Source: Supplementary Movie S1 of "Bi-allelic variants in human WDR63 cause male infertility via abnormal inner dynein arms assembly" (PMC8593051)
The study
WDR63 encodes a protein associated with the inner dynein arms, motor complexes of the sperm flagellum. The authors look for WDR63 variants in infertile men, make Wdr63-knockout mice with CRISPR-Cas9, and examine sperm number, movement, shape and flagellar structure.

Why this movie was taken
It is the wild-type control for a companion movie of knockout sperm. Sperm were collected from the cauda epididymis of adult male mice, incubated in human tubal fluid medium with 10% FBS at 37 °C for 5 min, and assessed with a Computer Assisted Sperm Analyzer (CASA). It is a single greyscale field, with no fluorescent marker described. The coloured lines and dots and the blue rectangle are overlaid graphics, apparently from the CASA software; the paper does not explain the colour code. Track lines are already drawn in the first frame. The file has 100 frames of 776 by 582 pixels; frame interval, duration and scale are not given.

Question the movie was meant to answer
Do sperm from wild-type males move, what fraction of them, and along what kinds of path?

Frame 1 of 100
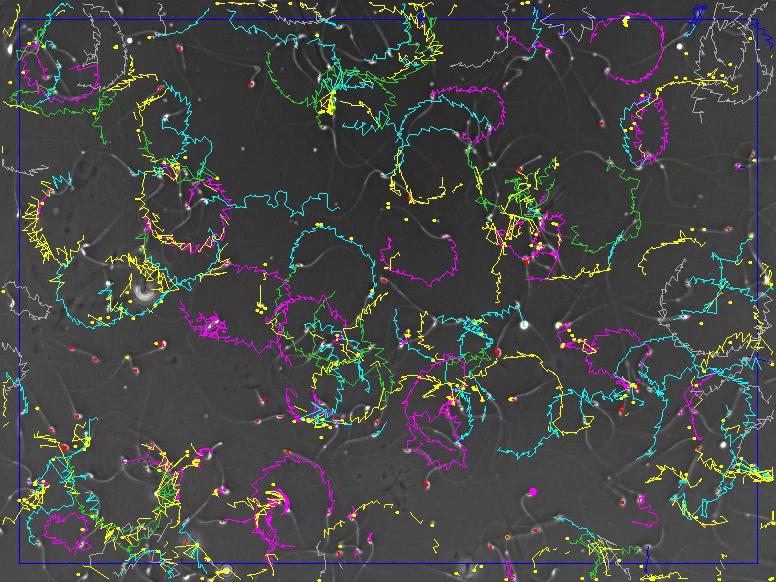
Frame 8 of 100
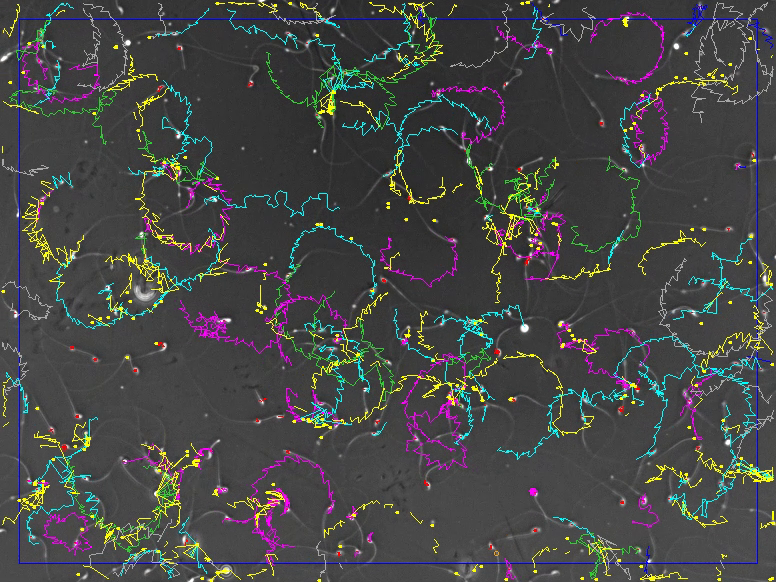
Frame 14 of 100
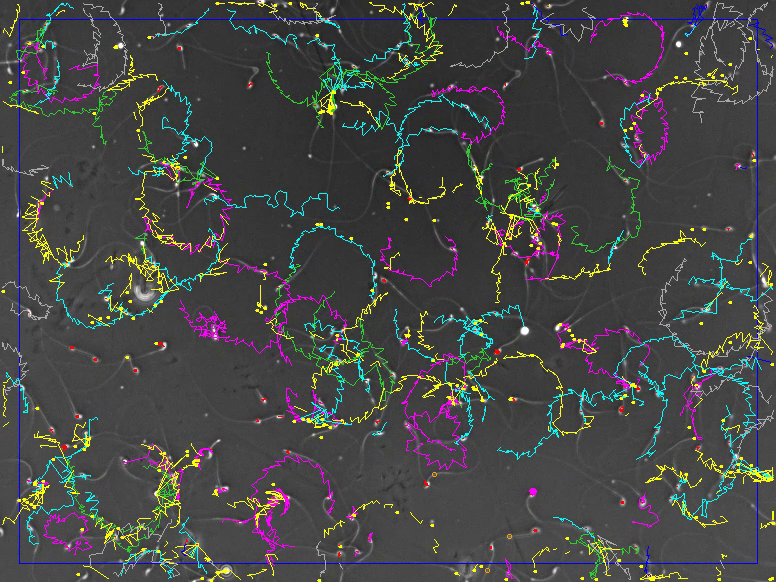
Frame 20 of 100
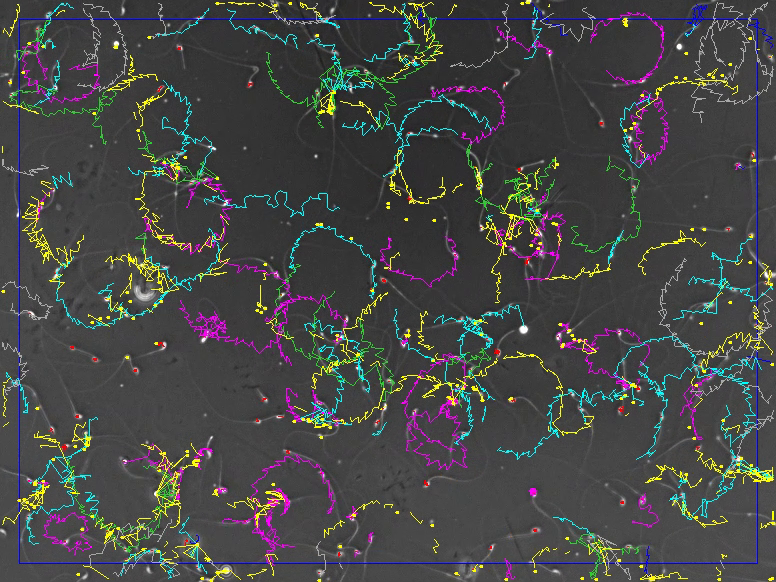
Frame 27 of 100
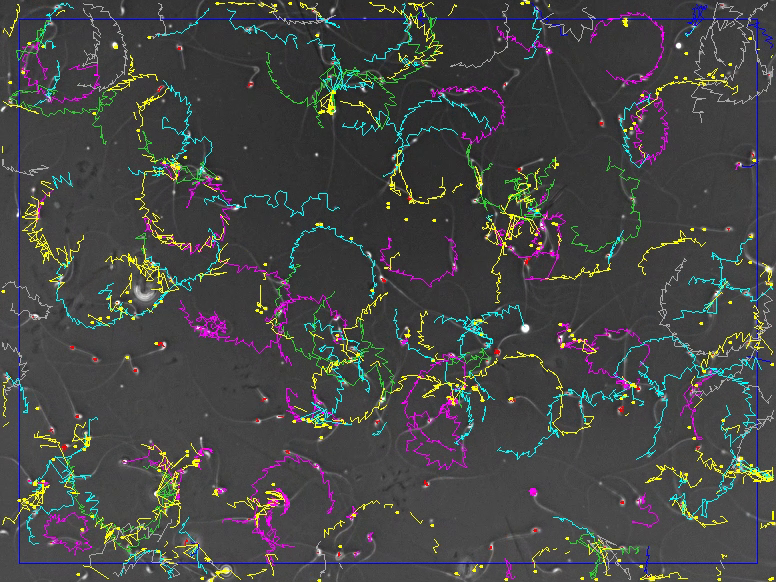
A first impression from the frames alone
Tethered beating sperm rotate slowly about their heads, mostly in one sense. The heads stay put while the tails keep bending. The mean tail direction also swings steadily: the cell inside the arc has its tail out to one side early, pointing away below mid-movie and past that late. The straight-tailed still cell does not turn, so stage or flow rotation is excluded. My notes count five such cells, four turning one way and one the other. A fixed axoneme turning steadily implies a net torque in every beat, so rotation could report waveform asymmetry without any head travel. CASA scores these cells as non-travelling. Spinning of tethered mouse sperm is known from other work (PMC4354980). The spread of rates and the unequal senses here are not explained by the background.

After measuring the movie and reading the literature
Stuck sperm spin, as already described
In the normal-mouse movie, five of eight measured sperm stuck by the head turned steadily around the stuck point while the tail beat, four clockwise and one counter-clockwise, a behaviour already described in mouse sperm.

A mouse sperm that sticks to glass by its head keeps beating. In this wild-type movie I scored eight such cells. Five turned steadily about the stuck point, four clockwise and one counter-clockwise; one turned slowly, one unsteadily and one hardly at all. The three cells named by the first reader are among the five, at 1.1, 1.7 and 2.3 degrees per frame clockwise. My first measurement guided the tracker with an expected end angle, so I repeated it with a start angle only; the rates held. Raw crops show the same swing.

The control is better than at first. My earlier still-cell value was unsound, because background subtraction erases a still tail. On raw images, eight of eight visibly still sperm stayed within 12 degrees. With neighbours turning opposite ways, flow and stage rotation are excluded. Heads are only roughly fixed: visible centres shift by 1 to 8 pixels, at most about one head length. Four to one does not differ from an even split, so 'mostly one sense' should be dropped.

What drives the turning was not shown here. A tail bend that matched spin sense in seven of seven cells vanished in a freer trace, and the CASA graphics hide the head hooks. Free swimmers do circle in both senses, 40 counter-clockwise and 43 clockwise among 83 steadily turning track fragments, or 10 and 13 among the longest tracks. Their median rate, about 2.7 to 2.9 degrees per frame, exceeds that of every steady tethered cell. A pinned circular swimmer, slowed by its attachment, would fit; no cell was followed through both states.

The literature supplies the rest. PMC4354980 reports that mouse sperm with the right cheek showing circle counter-clockwise and, when tethered, spin counter-clockwise; with the left cheek showing, both are clockwise. One of their tethered cells reversed its spin after rolling, and another did not spin. That accounts for mixed senses and non-spinners, contrary to the first reader. In tethered human sperm, rotation rate follows the second harmonic of the beat (PMC5680276), so unequal rates are unsurprising; the frame rate here is too low to test that.

The knockout movie is no test, since its sperm do not beat. The source paper uses the movies for motility percentages. Figs 2, 3, 4 and 6 and the supplement text show no spinning; the image of Fig. S3 could not be opened. The observation is real, but the behaviour is published; only these rates, for eight hand-picked cells, are added.

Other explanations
1. Flow or stage rotation (about 1%). For: the round body drifts a few pixels. Against: D and E, near each other, turn oppositely, and 8 of 8 still sperm do not turn.
2. Contacts with neighbours (about 5% as general cause). For: J swings mainly near frames 60-70 and A is crowded. Against: B, C and D turn at steady rates. Contacts were not scored one by one.
3. Tracking or overlay artefact (about 1%). Against: visible in raw crops; rates survive without slope guidance and without background subtraction.
4. Temporal (second-harmonic) asymmetry as torque source, as in tethered human sperm (PMC5680276); about 6%, a variant of the main account. Cannot be tested at about 4-5 frames per beat.
5. A single fixed rotation sense for every cell (about 2%). Against: D and G turn CCW; free circlers split 40:43.

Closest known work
PMC4354980 (opened) is nearest: mouse sperm tethered at the head 'spin' round the attachment. Right cheek gives CCW and left cheek CW, in free circling (no exception in >50 cells) and in tethered spinning; one tethered cell rolled and reversed its spin, and another did not spin. Spinning is attributed to flagellar asymmetry. Same: species, behaviour, both senses, non-spinning cells. Different: here rates for eight cells in one CASA field at 37 C, and no readable head side. Left as new: only that set of rates. It explains the mixed senses, contrary to the first reader.
PMC5680276 (opened): tethered human sperm rotate at 0-0.5 Hz, set by second-harmonic amplitude and phase, weakly related to mean curvature (R = 0.13). It offers a basis for unequal rates, in another species.
PMC8159377 (abstract only): beating of tethered mouse sperm. PMC6023239 (abstract only): rolling chirality in mouse sperm.

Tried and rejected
Tail bend as predictor of spin sense: 7 of 7, rejected after the freed and jittered trace gave mixed signs. Hook orientation: overlays cover heads; lateral centroids gave no clean reading. Still-cell slope from a check: withdrawn and replaced by eight raw-image controls. Two further control sites excluded: (50,440) at -0.20±0.07, with passing sperm and overlay nearby, and (78,460), where the tracker gave +1.76 and no still sperm is centred. Cell I turns +2.16 but its head track spans roughly 25 px, so it is not head-fixed. H, K, L, M and N were not scored: crowding, overlays or no clear pivot. KO: no beating cells to compare.

